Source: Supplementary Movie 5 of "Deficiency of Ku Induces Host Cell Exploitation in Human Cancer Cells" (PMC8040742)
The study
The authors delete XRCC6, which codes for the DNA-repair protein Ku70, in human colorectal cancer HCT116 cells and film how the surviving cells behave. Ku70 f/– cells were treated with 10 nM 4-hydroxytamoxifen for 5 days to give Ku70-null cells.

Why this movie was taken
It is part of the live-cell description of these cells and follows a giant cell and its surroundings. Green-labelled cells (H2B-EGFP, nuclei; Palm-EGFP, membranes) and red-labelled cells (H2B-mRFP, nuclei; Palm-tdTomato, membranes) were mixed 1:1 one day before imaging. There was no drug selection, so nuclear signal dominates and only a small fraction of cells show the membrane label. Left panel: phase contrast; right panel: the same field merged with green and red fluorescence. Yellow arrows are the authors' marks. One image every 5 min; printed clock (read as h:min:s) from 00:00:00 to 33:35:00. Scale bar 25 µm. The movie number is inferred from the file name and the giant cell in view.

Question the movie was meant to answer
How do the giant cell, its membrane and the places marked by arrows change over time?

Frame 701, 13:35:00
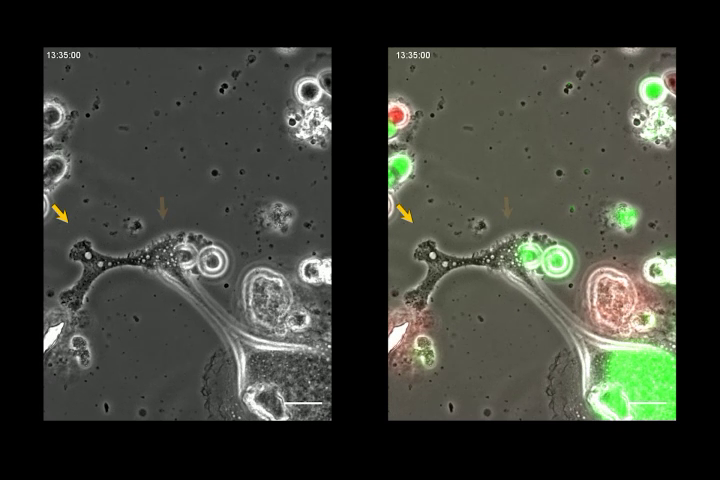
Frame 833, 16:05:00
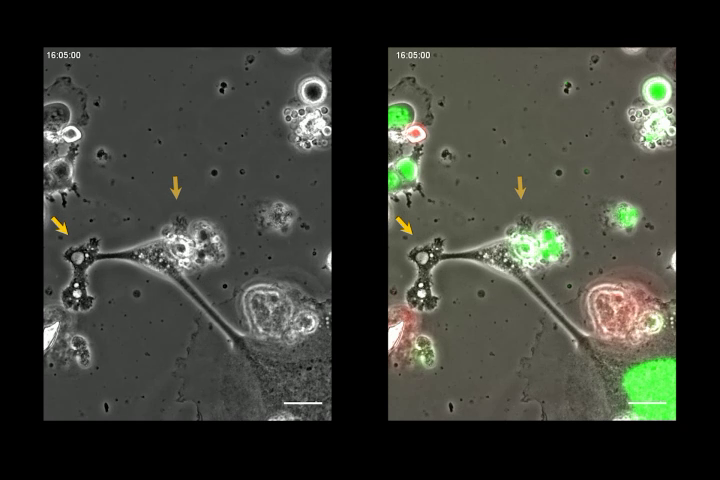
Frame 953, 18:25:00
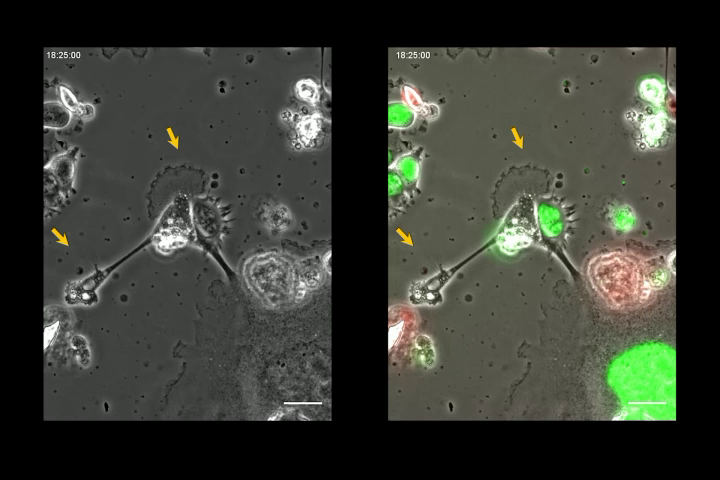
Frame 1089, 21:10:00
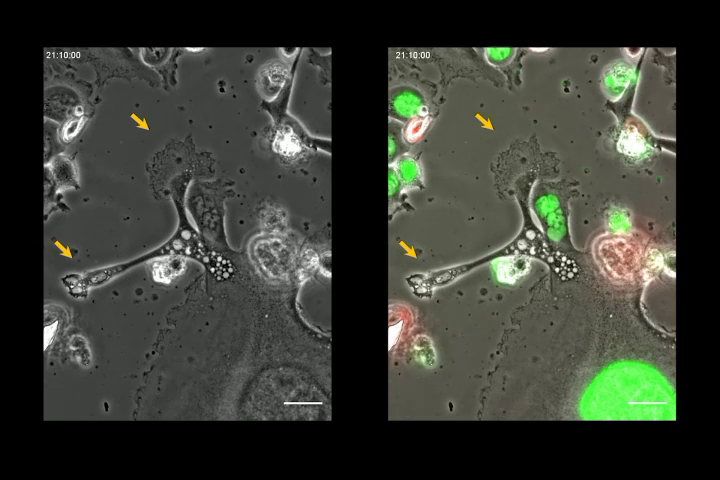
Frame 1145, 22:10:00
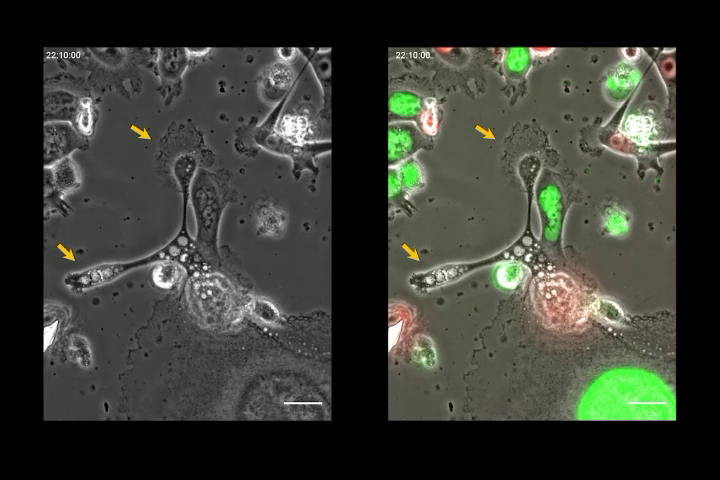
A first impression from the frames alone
Large vacuoles grow in distant ruffled tips, travel to the body, coalesce and dwindle beside the giant nucleus. Seen: a vacuole appears in the arm tip at about 12:20 and grows to about 8 µm by 15:00. Others enlarge in the second lobe and pad. From about 20:05 they collect at the stalk base as a tight cluster, which becomes a column of fewer, larger compartments (24:55-28:45), and about three remain near the nucleus by 31:40-32:10. They show no EGFP above the cytoplasm. Inference: macropinosomes or endolysosomes maturing along a path of more than 100 µm, so the giant may feed from remote ruffles. Osmotic stress vacuolation or defective PIKfyve-type fission could look the same.

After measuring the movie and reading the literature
Arm-tip vacuoles creep, then snap, toward the body
In one giant cancer cell, fluid-looking bubbles swell in far ruffled tips, creep slowly inward in single file, are then pulled in when the arm snaps back, and shrink beside the nucleus; what they contain is untested, and the swelling began minutes after an apparent disturbance of the whole dish.

What cannot be settled here comes first: no tracer, endosome marker, DNA dye or constant-medium control exists, so the identity of the vacuoles and the cause of their swelling are untested. Everything below is one giant cell with one arm.

Soon after 12:15 bright dots appear in a ruffled lobe far from the nucleus; one grows from about 4 to 8 µm by about 15:30, and a second, in the other lobe, from 2.6 to 5 µm. The pad had similar smaller vesicles in the first two hours and again from about 9:35, so the process did not begin at 12:20. Small vesicles also line the giant's own ruffled edge, so it is not unique to remote tips.

Movement came in phases. The first big vacuole went outward into the distal lobe. From about 19:50 compartments lined up in single file and crept roughly 15-25 µm inward over three hours, which supports the authors' single-file description. Then, between 22:50 and 22:55, the tip sprang back about 41 µm, bringing its compartments along; by 23:05 they lay in the pad. The column later sank into the giant's cytoplasm. No vacuole was followed for more than 100 µm, and no single fusion was resolved. All three last vacuoles shrank by about 60-70% in estimated volume while still sharp, so focus loss is not the cause.

The vacuoles show essentially no green above background, whereas the giant nucleus is intensely green. Together with swelling and shrinkage this favours fluid compartments over micronuclei, without excluding unlabelled DNA inside.

A confound matters. At 11:50 the image defocuses and its background steps. The defocus recurs in all three long movies tested (1, 3, 10), the step in Movies 1 and 3; rounded cells start to spread afterwards. One 48 h session fits the clock offsets (inference). A medium or culture-condition change is plausible but unstated in the Methods passages read. Fresh medium could stimulate macropinocytosis, or dilution could swell vesicles, resembling delayed hypotonic vacuolation (PMC11599563).

I favour macropinosome-derived vacuoles, possibly enlarged by that event, at about 60%. The tip swelling was seen in none of five other movies, sampled.

The paper already reports membrane-held bodies formed at tips, taken from outside and moved inward. Coalescing phase-bright macropinosomes are well known. What is left is a corrected description: fluid vacuoles, creep then snap, shrinkage, and an unreported disturbance. Dextran with LAMP1 and a DNA dye, in constant medium, would decide.

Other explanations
1) Delayed osmotic/lysosomal vacuolation after a relative hypotonic shift (LateVacs), about 23%. For: onset after the event, slow growth, later shrinkage. Against: vesicles in ruffled pads before it; no general vacuolation in sampled frames of Movies 1 and 3. May combine with the leading reading.
2) Defective PIKfyve-type fission, about 7%: could look the same; untested; late shrinkage argues mildly against.
3) Vacuoles of another cell overlying the giant, about 5%: a green cell and a floating red cell overlap the pad, but vacuoles end in the giant's cytoplasm.
4) Micronucleus-like DNA bodies (authors' resemblance), under 5%. For: round, membrane-bound, in single file. Against: begin as tiny dots, swell and shrink, no H2B signal. Unlabelled extracellular DNA inside is not excluded.
5) Focus artefact, under 3%: the focal plane did change at 11:50, but growth went on for 3 h afterwards.

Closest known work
Nearest: PMC8040742 (source, passages opened): same movie, tip origin, single-file inward transfer. New here: fluid-vacuole reading, sizes, snap retraction, shrinkage, disturbance.
PMC6169148 (opened): drug-induced phase-bright macropinosomes in colorectal cells from 30 min, fewer and larger by fusion, lucifer yellow positive, EIPA-sensitive. Same look; differs: drug, no arms.
PMC4329815 (opened, review): macropinosomes coalesce into large Rab7/LAMP1 phase-lucent vacuoles. Same kind; differs: death stimuli, no retraction.
PMC11599563 (opened): late LAMP-1-positive, dextran-negative vacuoles in hypotonic medium; main rival.
PMC11542918 (opened): macropinocytosis-like vacuoles coalesce in suspended, actin-disrupted MCF-10A cells.
PMC8590015 (abstract only): new macropinosomes move to the cell centre.

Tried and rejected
My first reading, that vacuoles stayed parked and only retraction moved them, was narrowed: the kymograph shows inward creep first (arm axis anchored by hand). Whole-frame difference for splices: dominated by duplicate frames. First scale-bar search failed. First panel registration hit its range edge, values discarded; repeat gave 345 px, r=0.93. Movie 4 background plot fell on black pixels, so not tested. Bright/dark fractions are weak measures of rounding. Vacuole counts in the column not attempted: overlapping. Light compartments in the Movie 10 cell not counted, as the authors call them fragmented nuclei.

